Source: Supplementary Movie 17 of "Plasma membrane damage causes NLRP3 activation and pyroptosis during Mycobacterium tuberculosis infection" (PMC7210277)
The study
The authors infect human macrophages with Mycobacterium tuberculosis (Mtb) and use live single-cell imaging to study host membrane integrity, inflammasome activation and cell death.

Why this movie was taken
It is part of a set that follows a reporter of plasma membrane damage together with a calcium dye during infection. The cells are THP-1 macrophages (human monocytic line, differentiated with PMA). Left panel: mNeonGreen-tagged ALG-2, a calcium-binding protein used as the damage reporter (green), with Mtb expressing BFP (blue). Right panel: the same field in grey, showing Calbryte-590, a fluorescent indicator of cytosolic calcium (brighter when calcium is higher). Widefield time-lapse, 35 frames; the printed clock runs from 0.000 to 5.678 min, so about 10 s per frame. Zero on the clock is the start of the clip; the time since infection is not given. The exact Mtb strain is not stated for this movie. Scale bar 10 µm.

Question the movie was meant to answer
Do the distribution of ALG-2 and the level of cytosolic calcium change during the recording, and if so when, where and for how long?

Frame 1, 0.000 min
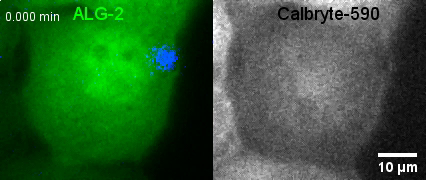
A THP-1 macrophage is holding a small cluster of Mtb at its margin, and at this moment its plasma membrane shows no sign of a calcium leak. A resting cell keeps cytosolic calcium near 100 nM against roughly millimolar calcium outside, so even a small breach lets calcium rush in. ALG-2 reads that change: its EF-hands bind calcium, exposing surfaces that grip partners such as ALIX, and in other cells this brings ESCRT-III to the wound to pinch off damaged membrane. Mtb can injure host membranes, notably through its ESX-1 secretion system, although the strain here is unstated. The experiment therefore asks whether calcium rises and ALG-2 gathers together, and whether this happens near the bacteria.

For now ALG-2 is spread through the cell without puncta or enrichment at the edge or around the bacteria. It is strongest in a central area that is probably the nucleus, and two small round areas there exclude it, most likely nucleoli. In a companion recording of the same reporter, a dye that stains DNA and RNA fills a similar ALG-2-bright body with round exclusions. Calbryte-590 is low and fairly even, with a mild central rise where the cell is thickest and no hotspot beside the Mtb. Neighbouring cells are brighter, which could mean higher calcium or simply more dye, since a single-wavelength indicator cannot separate the two. This is the baseline for the cell.

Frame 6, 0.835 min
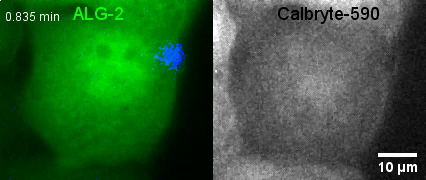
The macrophage keeps its calcium barrier intact for these 50 seconds, and the damage reporter stays idle. Calbryte-590 remains low, steady to within about 1% and with no rise across the cell or beside the Mtb, and ALG-2 stays diffuse, without puncta at the margin. The two agree: with cytosolic calcium near rest, most ALG-2 probably has empty EF-hands and diffuses freely instead of gripping its partners. Contact with bacteria is therefore not enough, by itself, to produce a detectable breach over this period, although a leak that is very small, or shorter than the 10 s sampling, could be missed.

The Mtb cluster shifts outward by 1–2 µm, part of which is shared with the cell margin, so this could be slight cell movement rather than active transport. The two ALG-2-poor round areas persist, as nucleoli would.

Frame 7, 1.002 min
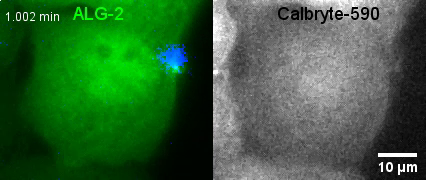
The macrophage now shows its first sign of membrane damage, and it appears at the Mtb. Within one 10 s interval, ALG-2 gathers into a small bright patch, under 1–2 µm across, on one side of the bacterial cluster at the cell margin, while the rest of the reporter stays diffuse. Calbryte-590 rises by about a third over the whole cell in the same interval. The likeliest reading is that a small breach opened beside the bacteria and let in calcium, which loaded ALG-2's EF-hands and let it bind partners at the damaged membrane.

The dye forms no bright spot at the Mtb, and the thick centre is still brightest, but relative to rest the rise is graded: roughly 60% close to the bacteria and 20% at the far side of the cell. That fits entry on the Mtb side followed by spread within seconds, although store release could amplify it and a thickening margin could exaggerate the near end. The sampling cannot show whether calcium or ALG-2 changed first. Widefield imaging cannot tell plasma membrane from phagosome. Companion recordings of other cells favour the plasma membrane: propidium iodide enters a cell as ALG-2 gathers at its Mtb, whereas galectin-3 gathering at a damaged phagosome brings no cytosolic calcium rise. One frame makes this an onset; persistence will test it.

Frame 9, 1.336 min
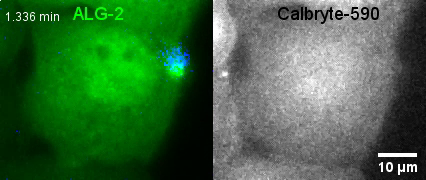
The macrophage's response at the Mtb is sustained and growing, so the onset was not a one-frame flicker. Over these 20 s the ALG-2 patch brightens and enlarges at each step, to about 7–8 µm², though it still covers only the near side of the bacterial cluster. Calbryte-590 climbs in parallel to about 1.75 times its resting level, with no clear matching rise in the neighbours, so calcium is probably entering or being released faster than the cell's pumps can clear it.

Calcium is now raised cell-wide, though still most steeply toward the bacteria, and the only obvious ALG-2 patch is at the Mtb. Either calcium is far higher right at a breach, too locally for widefield imaging of the dye to resolve, or only injured membrane there offers partners to hold the loaded protein. The growing patch could mean more ALG-2 binding at one wound or damage spreading along the bacterial contact. If ESCRT-III repair has begun, it has not yet brought calcium down, but ESCRT is not labelled here.

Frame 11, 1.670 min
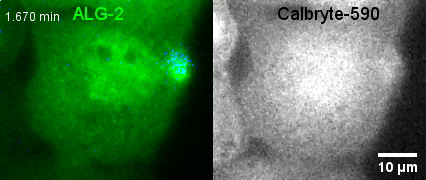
The macrophage is losing ground to the calcium load: Calbryte-590 climbs again in both 10 s steps, by similar amounts, to about 2.2 times rest, while the neighbours change little. Influx, perhaps amplified by store release, still outpaces the pumps, and any repair under way has not closed the leak.

The dye now also brightens locally at the margin by the Mtb, where the edge bulges outward by roughly 2–3 µm. This strengthens the case for calcium entry there, although a thicker bulge holding more dye, or some reporter bleed-through, could add to it. ALG-2 brightens further and its patch doubles in area, now covering nearly half of the bacterial signal, so the injured zone is still recruiting it. The Mtb signal itself has dimmed by about a third, so the bacterial outline is becoming less certain.

Elsewhere ALG-2 turns grainy, most strongly within the central, probably nuclear area and more faintly in the cytoplasm. In other cells, calcium-loaded ALG-2 binds Sec31A at ER exit sites and also interacts with splicing proteins in the nucleus (PMC5037681), so these specks may reflect the cell-wide rise rather than new wounds. If they persist, ALG-2 cannot be said to gather only at the Mtb.

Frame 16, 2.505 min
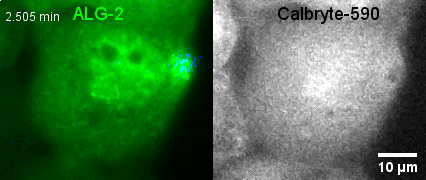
The macrophage has turned the corner on its calcium load. Calbryte-590 peaks at about 1.8–2.0 min, at roughly 2.4 times rest or more because the display saturates in the centre, then falls over the next 30 s to below its 1.670 min level, while the neighbours change little, so general bleaching is an unlikely cause. Pumps are now probably clearing calcium faster than it enters, as expected if the breach is shrinking or being resealed. Waning store release, or dye escaping through the wound, could also contribute.

ALG-2 remains concentrated at the Mtb while calcium falls. Its patch is still slightly larger than at 1.670 min, about 20 µm², but its growth has slowed. It may be held by partners on the injured membrane, or simply by calcium that is still about twice its resting level across the cell and possibly higher right there.

The specks persist and sharpen, mostly in the centre, where ALG-2 also gains contrast around the two probable nucleoli. ALG-2 therefore does not gather only at the Mtb: calcium-loaded protein probably binds nuclear partners as well, and fainter cytoplasmic specks could be ER exit sites or wounds on internal membranes.

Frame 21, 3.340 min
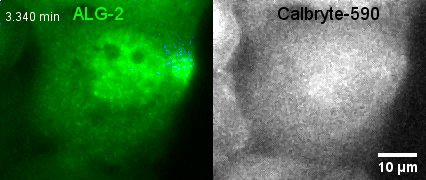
The macrophage is settling onto a raised plateau rather than recovering. Calbryte-590 falls to its lowest point at about 2.8 min, still about 1.9 times rest, then edges up by a few per cent. The fast clearance is therefore over, and uptake and extrusion by the pumps are nearly balanced against whatever calcium still enters or leaks from stores. A residual leak would fit, as would a slow return of the stores to rest; the dye cannot separate them.

ALG-2 stays concentrated at the Mtb throughout, now well over a minute after the calcium peak, with a patch of nearly constant size. Partners on the injured membrane could hold it, but cytosolic calcium is still about double, so the retention does not yet show that it can outlast the calcium signal, or whether the wound has sealed.

The specks in the central and cytoplasmic areas also persist, as expected while calcium stays up. The Mtb signal has become faint and patchy, so its apparent spread in single frames says little about bacterial movement.

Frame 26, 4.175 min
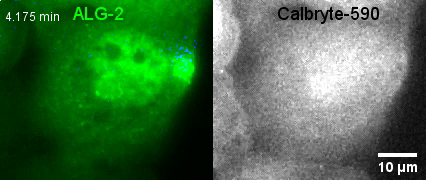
The macrophage is taking on calcium again, though modestly. Calbryte-590 changes little until about 3.5 min, then climbs by roughly 8% over the next 40 s, more than the neighbours and in every part of the cell, starting from a plateau that was still about twice rest. This is a shallow second rise on an incompletely cleared first one, not a new transient from baseline. The first breach may have been incompletely sealed and widened slightly, or a new one may have opened; renewed store release, or slower pumping, could also contribute. The rise is proportionally similar near the Mtb and far from it, so it does not locate the source.

ALG-2 points to the same site as before: its patch becomes somewhat larger and brighter beside the Mtb, with the faint bacterial signal mostly along one flank. Additional calcium is probably loading more ALG-2 onto membrane that is still injured. The specks remain, mainly in the probable nucleus, without a clear further change.

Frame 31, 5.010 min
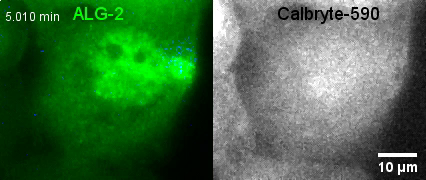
The macrophage begins to clear its calcium again, so the second rise also fails to run away. Calbryte-590 stays high until about 4.3–4.5 min, then drops over the next 30 s across the whole cell, including the margin by the Mtb, to slightly below the earlier plateau, while the neighbours hold steady. Entry or store release has probably fallen below what the pumps remove, as it would if the wound were resealing. Because the second rise was shallow and began from an already raised level, one fluctuating leak fits as well as a second injury; store release and refilling remain possible.

ALG-2 stays at the Mtb during this fall. Its patch is largest at about 4.3–4.8 min and only slightly smaller at 5.010 min, and the specks in the nucleus and cytoplasm have not clearly faded. Calcium is still nearly twice rest, so ALG-2 could remain loaded and this is not yet proof of calcium-independent retention. The Mtb signal is too faint here to show whether the bacteria moved relative to the patch.

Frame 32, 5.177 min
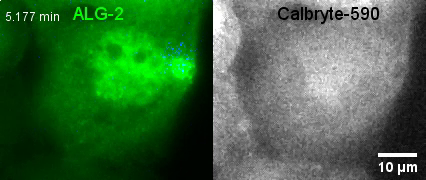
The macrophage is clearing calcium faster. Calbryte-590 drops by about 10% in this 10 s step, across the cell and at the margin by the Mtb, leaving it at about 1.7 times rest and for the first time well below the earlier plateau. The neighbours stay nearly unchanged, so shared flicker or focus explains little of it. Pumps probably now remove calcium clearly faster than it enters, as expected if the breach is narrowing, although fading store release would look the same.

ALG-2 keeps a compact, bright patch against the Mtb, only slightly reduced, while the cytoplasm becomes smoother and the specks there begin to fade. That is what freely exchanging ALG-2 would do as it loses calcium, whereas the patch is held more firmly, by longer-lived partners or by calcium still high at the wound. One step cannot show whether calcium will settle at baseline.

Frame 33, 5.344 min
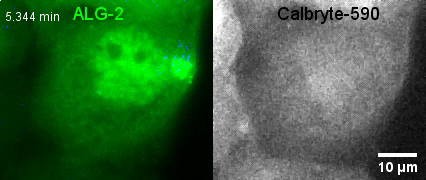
The macrophage now clears calcium most steeply: in this single 10 s step Calbryte-590 falls from about 1.7 to 1.4 times rest, the largest drop of the recording, throughout the cell and with the neighbours little changed. Removal has clearly overtaken entry or store release, as an abrupt end to the leak would produce. Resealing of the wound is therefore an attractive reading, although shutting off store release would look the same.

ALG-2 now separates into two behaviours. The cytoplasmic specks largely disappear into a smooth background and those in the probable nucleus weaken, while the patch at the Mtb stays compact and bright, only slightly smaller. The nucleoli and patch remain well outlined, so blur alone explains this poorly; specks losing ALG-2 as calcium falls is more plausible. The patch would then be held by longer-lived partners or by calcium still high at the wound.

One or two tiny ALG-2 dots sit at the cell edge beside the patch, where small projections have been visible for several frames. They could be budding or damaged membrane gathered for shedding, which ALG-2 and ESCRT-III carry out in wounded epithelial cells (PMC8755444), but no release is seen.

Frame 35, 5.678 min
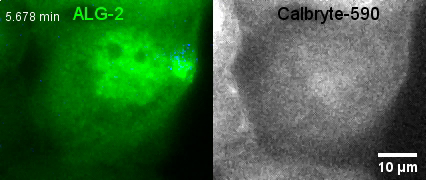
The macrophage ends the clip with most of its calcium load cleared and no third rise. Calbryte-590 declines only slightly over these last 20 s and levels off about a third above rest, from under 20% far from the Mtb to well over half close to them. Entry or store release is probably close to balanced by the pumps; the excess near the bacteria could be a small residual leak or extra dye in the bulged margin. A neighbour brightens for a single frame, but this cell does not follow.

ALG-2 stays concentrated at the Mtb, but its patch shrinks to about 15–16 µm², some 35–45% below its greatest extent, while the cytoplasmic specks remain sparse. Some ALG-2 is therefore leaving as calcium falls, and what remains suggests slower release from injured membrane or calcium still high there. The tiny dots beside the patch stay attached to the cell edge, so I see no shedding.

Overall, the cell shows one calcium elevation of about four and a half minutes with two maxima: a main one at about 1.8–2.0 min and a shallow one at about 4.3–4.5 min. ALG-2 stays at the bacteria from 1.002 min to the end. Membrane injury at the Mtb with a fluctuating leak and partial repair fits best, but sealing was not tested.

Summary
A macrophage keeps cytosolic calcium far below outside levels, so a membrane breach lets calcium in. Calcium-loaded ALG-2 binds partners such as ALIX and, in other cells, helps bring ESCRT-III to wounds. Here, calcium stays low and ALG-2 diffuse until about 0.8 min, despite Mtb at the cell margin. At 1.002 min ALG-2 gathers beside the bacteria as calcium begins to rise across the cell, most steeply on the Mtb side. Calcium peaks at about 1.8–2.0 min, at 2.4 times rest or more, falls to a plateau of about twice rest, and rises again by about a tenth to a shallow second maximum at 4.3–4.5 min. It then drops steeply, fastest between 5.18 and 5.34 min, and ends about a third above rest. ALG-2 stays at the Mtb throughout, although its patch shrinks in the final fall; specks in the probable nucleus and cytoplasm appear as calcium rises and fade as it falls. A fluctuating leak at one injured site with partial repair fits best, but calcium release from stores could contribute. ESCRT and membrane integrity were not measured, so sealing is unproven.

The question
Both change, and the movie clearly shows when and where for this one cell. ALG-2 is diffuse at 0.000 min, gathers beside the Mtb from 1.002 min (well developed at 1.336 min), and remains there at 5.678 min. It therefore lasts at least 4.7 min, but its full duration is unknown. Cytosolic calcium rises cell-wide at about 1.0 min and stays at about 1.9 times rest or more from roughly 1.5 to 5.0 min, with a main and a shallow second maximum, before falling to about 1.4 times rest by 5.34 min. The movie answers only partly what these changes mean: it cannot order their onsets within 10 s, and the early gradient toward the Mtb suggests, but does not prove, entry there. It cannot by itself distinguish plasma membrane from phagosome damage. Companion recordings favour the plasma membrane: a membrane-impermeant dye enters a cell as ALG-2 gathers at its Mtb, and galectin-3-marked phagosome damage brings no calcium rise.

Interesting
First, calcium does not return to rest between its two maxima. The shallow second rise could be a leak that widens again or a store-driven change. I am confident of its presence, but not its cause. In epithelial cells, a fungal pore-forming toxin causes repeated calcium transients that need external calcium and accompany ALG-2–ESCRT-III repair (PMC8755444). Imaging a membrane-impermeant dye, with external calcium removed or stores emptied by thapsigargin, would help separate them.

Second, the ALG-2 patch loses about 35–45% of its greatest area as calcium finally falls, while the cytoplasmic specks almost vanish. The part that remains could be held by long-lived partners or a local leak. The difference between patch and specks is clear; its cause is not. Chelating calcium after recruitment, with FRAP and labelled ALIX and CHMP4B, would test this.

Third, central ALG-2 becomes grainier and more sharply bounded around the two dark round areas as calcium rises, so calcium-loaded ALG-2 probably gathers in the nucleus around nucleoli. A companion recording, where a nucleic-acid dye fills a similar body, supports the identity, and ALG-2 is known to bind splicing proteins (PMC5037681). Focus or cell shape may contribute. The sharper boundary partly outlasts the calcium fall. A nuclear dye, SC35 and Sec31A markers, and confocal stacks would decide.

